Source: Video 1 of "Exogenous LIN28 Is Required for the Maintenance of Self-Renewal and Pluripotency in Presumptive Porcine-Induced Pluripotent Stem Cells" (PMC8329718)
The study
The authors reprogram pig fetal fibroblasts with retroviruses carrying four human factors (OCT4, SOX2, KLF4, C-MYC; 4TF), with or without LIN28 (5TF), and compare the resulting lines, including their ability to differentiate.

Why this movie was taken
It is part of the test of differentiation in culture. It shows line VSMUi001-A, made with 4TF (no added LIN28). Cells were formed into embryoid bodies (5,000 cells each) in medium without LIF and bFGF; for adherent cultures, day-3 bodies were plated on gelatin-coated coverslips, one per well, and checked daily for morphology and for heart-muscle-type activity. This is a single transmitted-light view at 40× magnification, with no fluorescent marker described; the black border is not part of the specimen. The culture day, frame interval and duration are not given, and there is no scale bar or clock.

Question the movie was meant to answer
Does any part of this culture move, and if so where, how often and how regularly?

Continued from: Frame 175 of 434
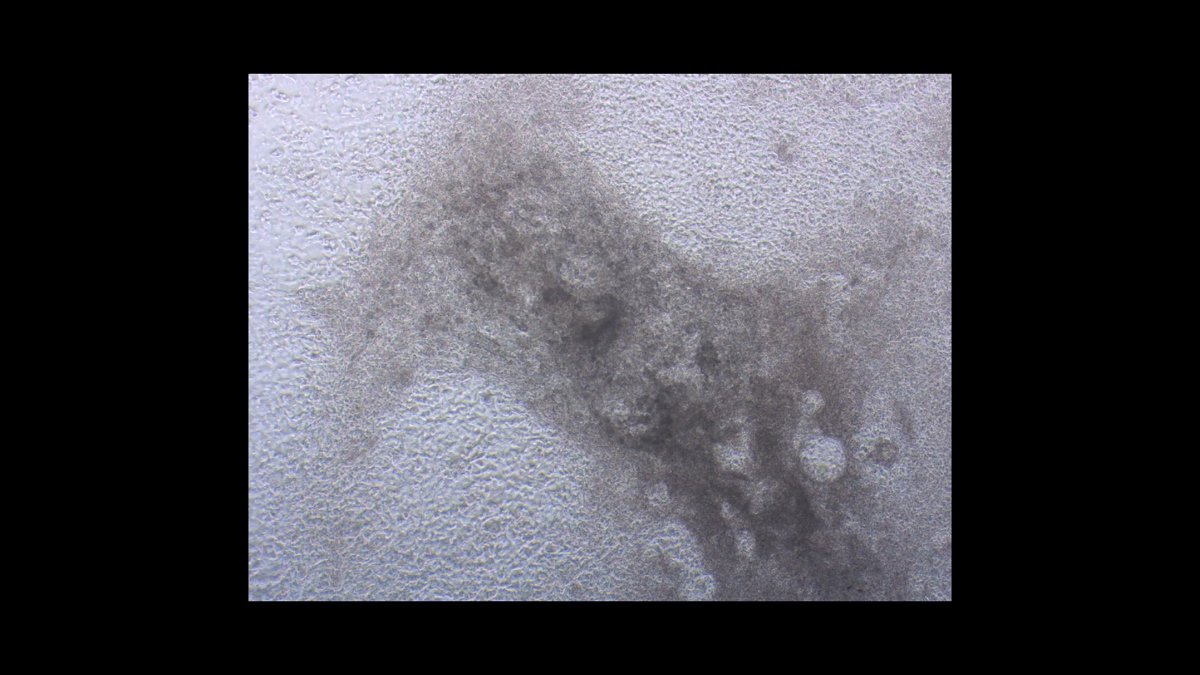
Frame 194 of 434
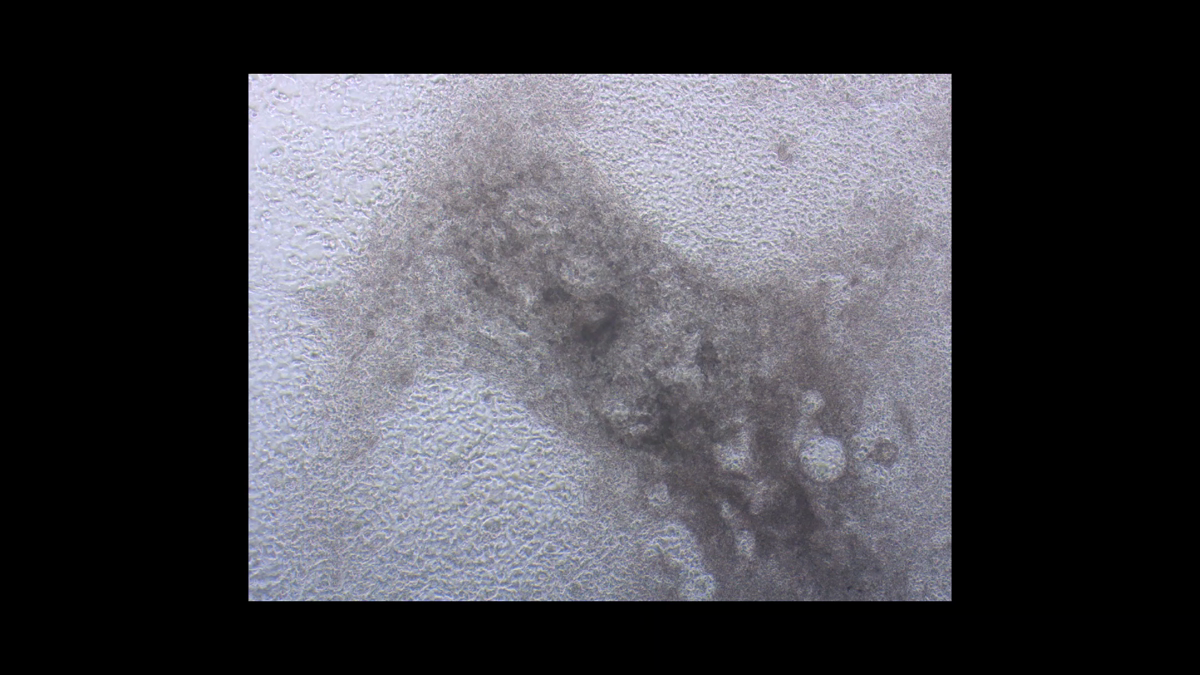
The contractile patch probably fires a sixth time, within the predicted window. The folds near the cysts have already begun their small pull by frame 178, while the rest of the ridge is still relaxed. By frame 181 the mottled clumps above the ring-like feature have rearranged and the fine dark strands on the flank below it have blurred, and both remain altered at frame 185. By frame 188 the clumps and strands are back in their resting arrangement, which holds through frame 194, while the cysts and thin sheet stay in place.

The ridge as a whole moves about 36 frames after the fifth twitch, and the six events average roughly 32 frames apart. A successful prediction favours a recurring pacemaker over chance twitches, although slow, rhythmic smooth muscle would also fit. The folds have led in each twitch where the start was caught, so the pacing cells may sit near them. The whole-ridge displacement lasts about 6 frames, so the patch spends most of each cycle relaxed. The blurred strands may mean that shortening cells tilt or lift the stacked tissue through the focal plane, with elastic neighbours and matrix restoring it as the cells relax.

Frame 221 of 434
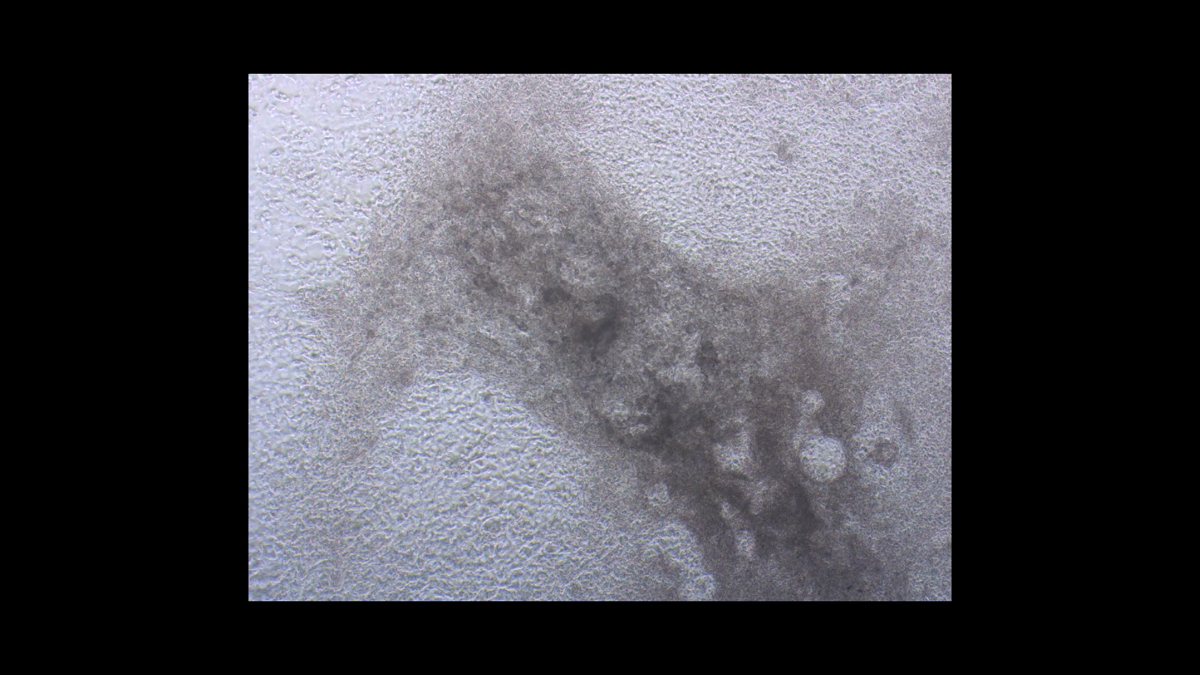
The contractile patch probably fires a seventh time, and the order of its movement is clear. From frame 205 to frame 210 only the folds near the cysts and the ridge margin beside them are pulled, while the tissue around the ring-like feature is still relaxed. From frame 211 to frame 216 the mottled clumps above the ring have rearranged and the strands on the flank have lost definition, and the folds have already partly returned. By frame 217 the resting pattern is back, and it holds at frame 221. The cysts and thin sheet stay still.

Contraction seems to start near the cysts and pass toward the far end of the ridge, as at the first twitch. A pacing group near the folds that excites its neighbours would explain a repeated origin; transfer of tension through passive tissue could look similar.

The ridge as a whole moves 30 frames after the sixth twitch, and because the folds were further along than at frame 178, the true interval is probably slightly shorter than that. The seven twitches still average roughly 32 frames, with no clear slowing. Stem-cell-derived cardiomyocytes beat more slowly when cooled [PMC10098744], so marked cooling on the stage is unlikely. Smooth muscle is still not excluded.

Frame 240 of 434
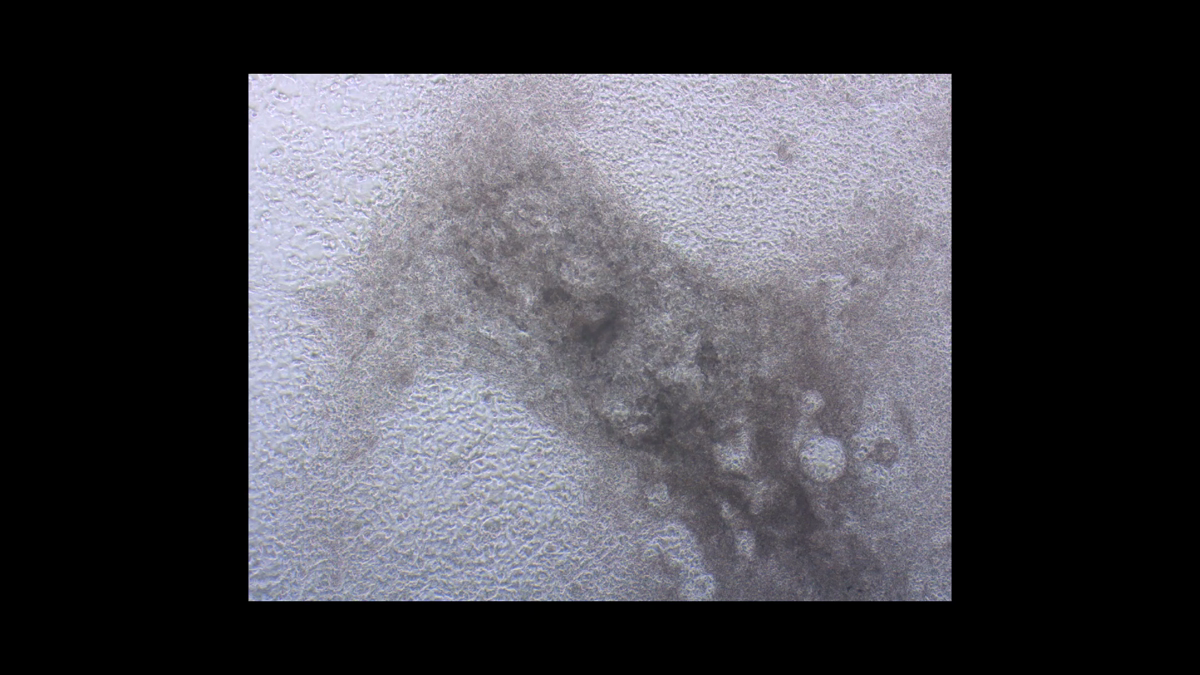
The contractile patch stays relaxed from frame 221 to frame 240. The mottled clumps above the ring-like feature, the fine strands on the flank, the dark knot and the folds toward the cysts all keep their resting arrangement. The cysts and thin sheet are also still.

The quiet fits the rhythm so far. The seventh twitch took in the whole ridge at frame 211, so a spacing of 30 to 36 frames puts the next at about 241 to 247, just after this interval. No extra twitch appears during the rest, as expected if one pacemaker drives the patch rather than several uncoupled groups firing independently. The folds, which have pulled early before several twitches, have not yet moved. The patch's cells are probably drifting back toward threshold now, but membrane potential and calcium cannot be seen here. Continued rest well beyond frame 247 would suggest a missed beat or a less regular pacemaker.

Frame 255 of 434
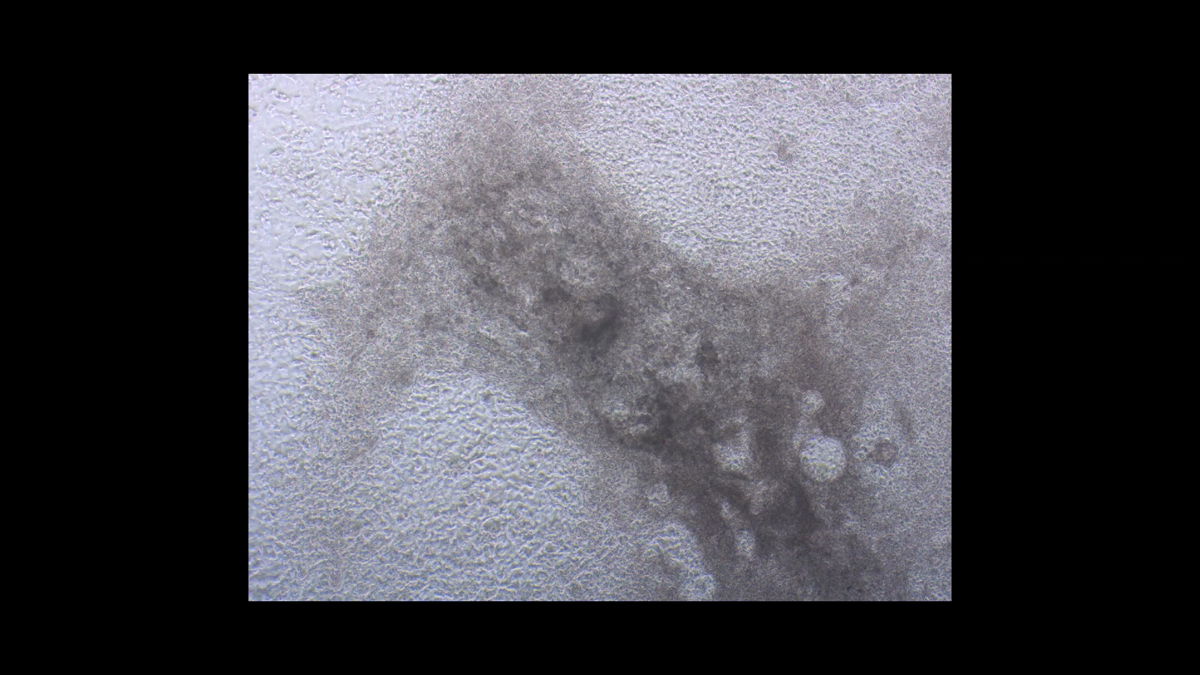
The contractile patch probably fires an eighth time, at the start of its predicted window. From frame 241 to frame 246 the folds near the cysts, the clumps on the flank and the tissue above the ring-like feature are all drawn inward together. From frame 247 the folds and most of the flank are back, while the tissue above the ring keeps a small displacement for a few frames more. By frame 253 the whole ridge is at rest, and it remains so at frame 255. The cysts and thin sheet stay still.

The whole ridge moves 30 frames after the seventh twitch, so the rhythm holds without a pause. Relaxation again finishes last at the end farthest from the cysts, as it did at the third and fifth twitches. That repeated order suggests a fixed path of activation from the cyst side, though slower relaxation or passive drag in the far tissue could add to it. The size of the pull resembles earlier twitches, so neither shortening nor recovery appears to be failing. Cardiomyocytes remain the leading, unproven candidate.

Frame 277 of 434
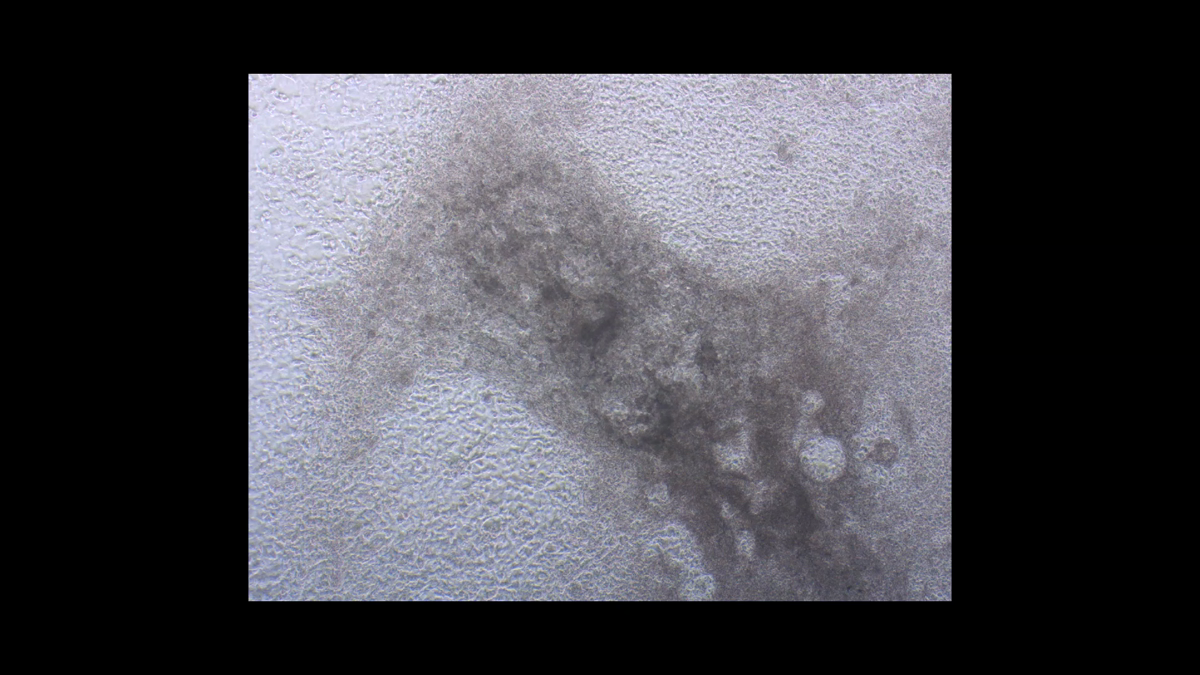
The contractile patch probably fires a ninth time at the end of this interval and is still displaced at frame 277. The ridge rests through frame 270. From frame 271 the folds near the cysts edge very faintly away from them, and at frame 277 the mottled clumps above the ring-like feature and on its flank have rearranged, with the fine strands losing definition. The cysts and thin sheet stay still.

The whole ridge moves 36 frames after the eighth twitch, within the usual spacing. The folds again stir first, at the site where earlier twitches began, which supports a pacing group near the cysts whose activity then reaches the rest of the ridge. By frame 277 the folds themselves are already less displaced than the tissue around the ring, as expected if the cyst side leads throughout. The mechanical order alone does not prove an electrical one: in sheets of human stem-cell-derived cardiomyocytes, contraction did not always start in the same order as the electrical impulse [PMC7511828]. Recovery of the ridge is not yet visible.

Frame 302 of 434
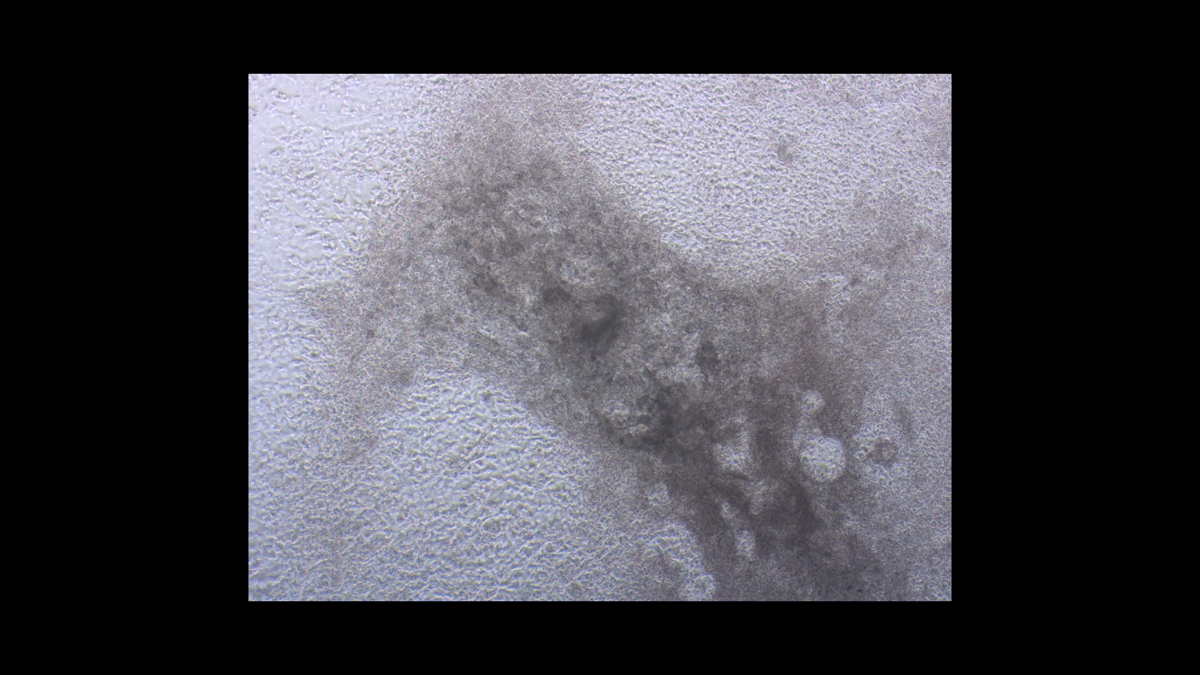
The contractile patch relaxes and then rests, completing the ninth probable twitch. It is still displaced at frame 281, but by frame 285 the small bright spot beside the dark clumps has drawn out into its resting pale streak, and the folds above the ring-like feature and the streaks on the flank have regained their pattern. This arrangement holds through frame 302, while the cysts and thin sheet stay still.

The whole-ridge displacement lasted about 6 frames, much like earlier twitches, so the patch shortens for a similar time on each beat. That suggests the cells' contraction and calcium clearance are stable, though calcium is not measured here. Recovery to the same shape again points to elastic recoil. The long rest that follows takes up most of the cycle, as in a slow pacemaker whose cells drift back to threshold. With a spacing of 30 to 36 frames, the next twitch is due at about frames 307 to 313, so the quiet through frame 302 is expected.

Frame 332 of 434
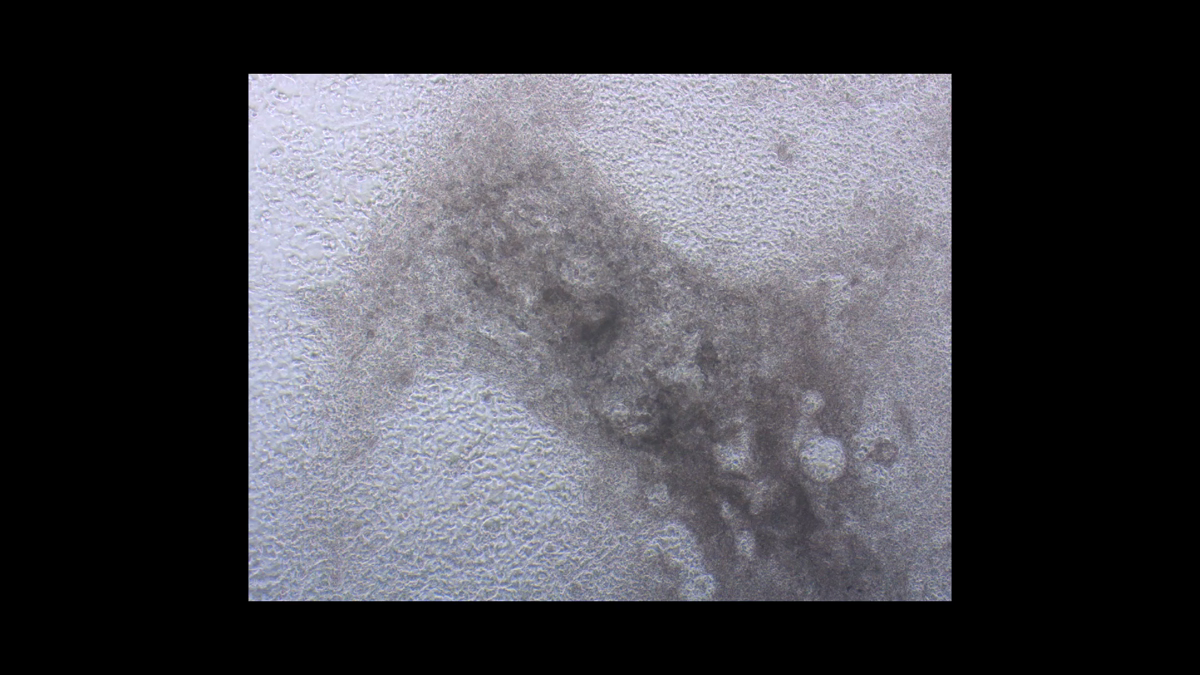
The contractile patch probably fires a tenth time, on schedule. At frame 307 the folds near the cysts and the clumps above the ring-like feature have rearranged and the streaks on the flank have lost definition; all remain altered at frame 312. From frame 313 the folds and flank are nearly back, with only a slight displacement left in the tissue above the ring. By frame 319 the whole ridge is at rest, and this holds through frame 332, while the cysts and thin sheet stay still.

The whole ridge moves 30 frames after the ninth twitch, and the average spacing is still roughly 32 frames. Ten twitches without a miss favour one dominant pacemaker with a reliable path to the rest of the patch; weakly coupled cells would be more likely to drop a beat. The last trace of displacement again lies toward the end farthest from the cysts. The whole-ridge displacement lasts about 6 frames, so shortening and relaxation seem unimpaired. Cardiomyocytes still lead, without proof of identity.

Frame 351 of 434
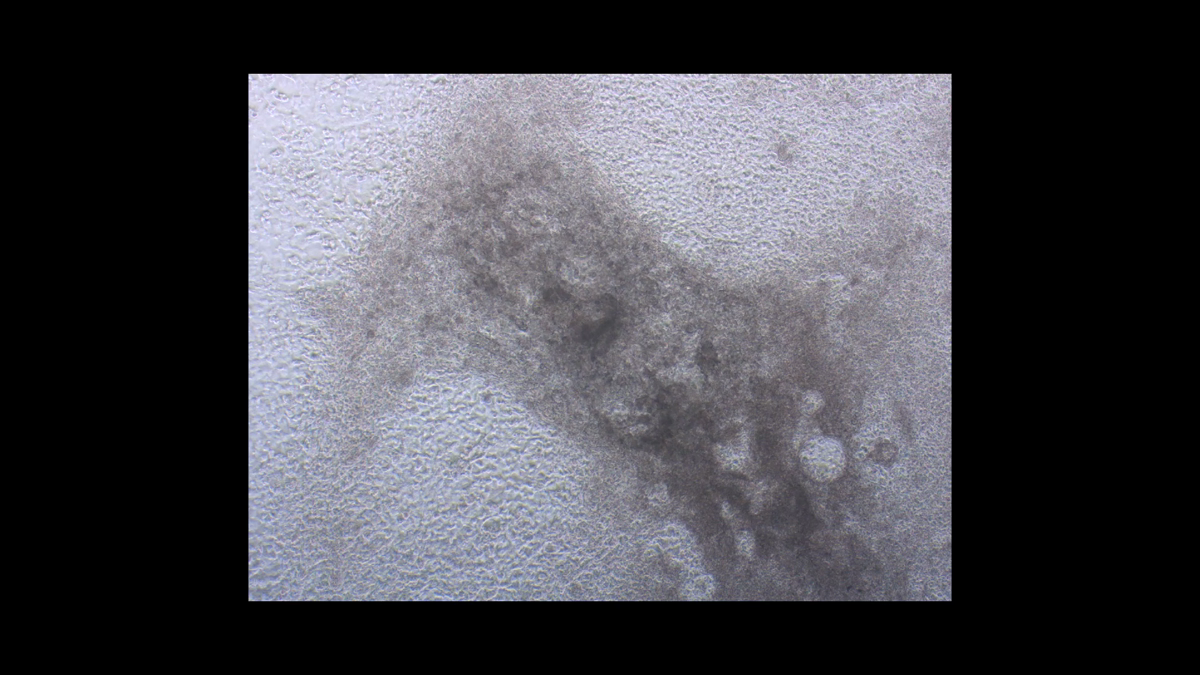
The contractile patch probably fires an eleventh time and is back at rest by frame 351. The tissue keeps its resting arrangement through frame 342. From frame 343 to frame 348, the pale streak beside the dark clumps has drawn into a compact spot, and the folds above the ring-like feature and strands on the flank have lost definition. From frame 349 the streak, folds and strands are back. The cysts and thin sheet stay still.

The displaced state lasted about 6 frames, so shortening and recovery remain brief. The whole ridge moved 36 frames after the tenth twitch, at the long end of the usual spacing, while the average stays near 32. Because each image is repeated for six frames, spacings of 30 and 36 can come from true intervals only a little apart. A pacemaker with modest beat-to-beat variation, as in small cardiomyocyte patches elsewhere, fits; a single longer interval is weak evidence of slowing. Another twitch at about frames 373 to 379 would support steady pacing.

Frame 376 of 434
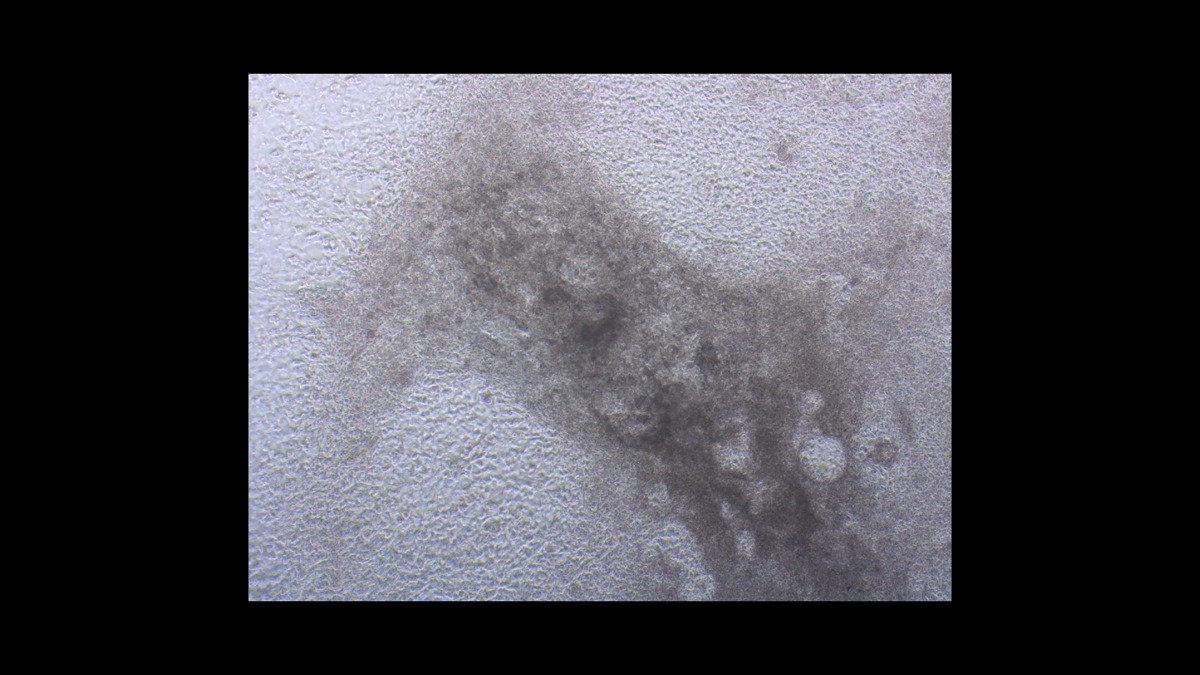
The contractile patch probably begins a twelfth twitch, at the start of its predicted window, and is still displaced at frame 376. It rests from frame 349 through frame 372. From frame 373 the pale folds toward the cysts are drawn away from them and the lower flank is pulled inward, while the tissue above the ring-like feature has not yet moved. The large cyst and thin sheet stay still.

This catches the contraction partway along the ridge: the cyst side and the lower margin are already shortening or being pulled while the far, upper part still waits. The folds also moved first at earlier twitches, so the origin seems fixed near the cysts. A pacing group there, passing its impulse to coupled neighbours, would explain both the repeated site and the delay, though spread of tension cannot be excluded.

The folds move about 30 frames after the eleventh twitch was seen, so the previous, slightly long interval was not the start of lasting slowing. Recovery has not yet been seen, and cardiomyocytes remain the leading but unproven source.

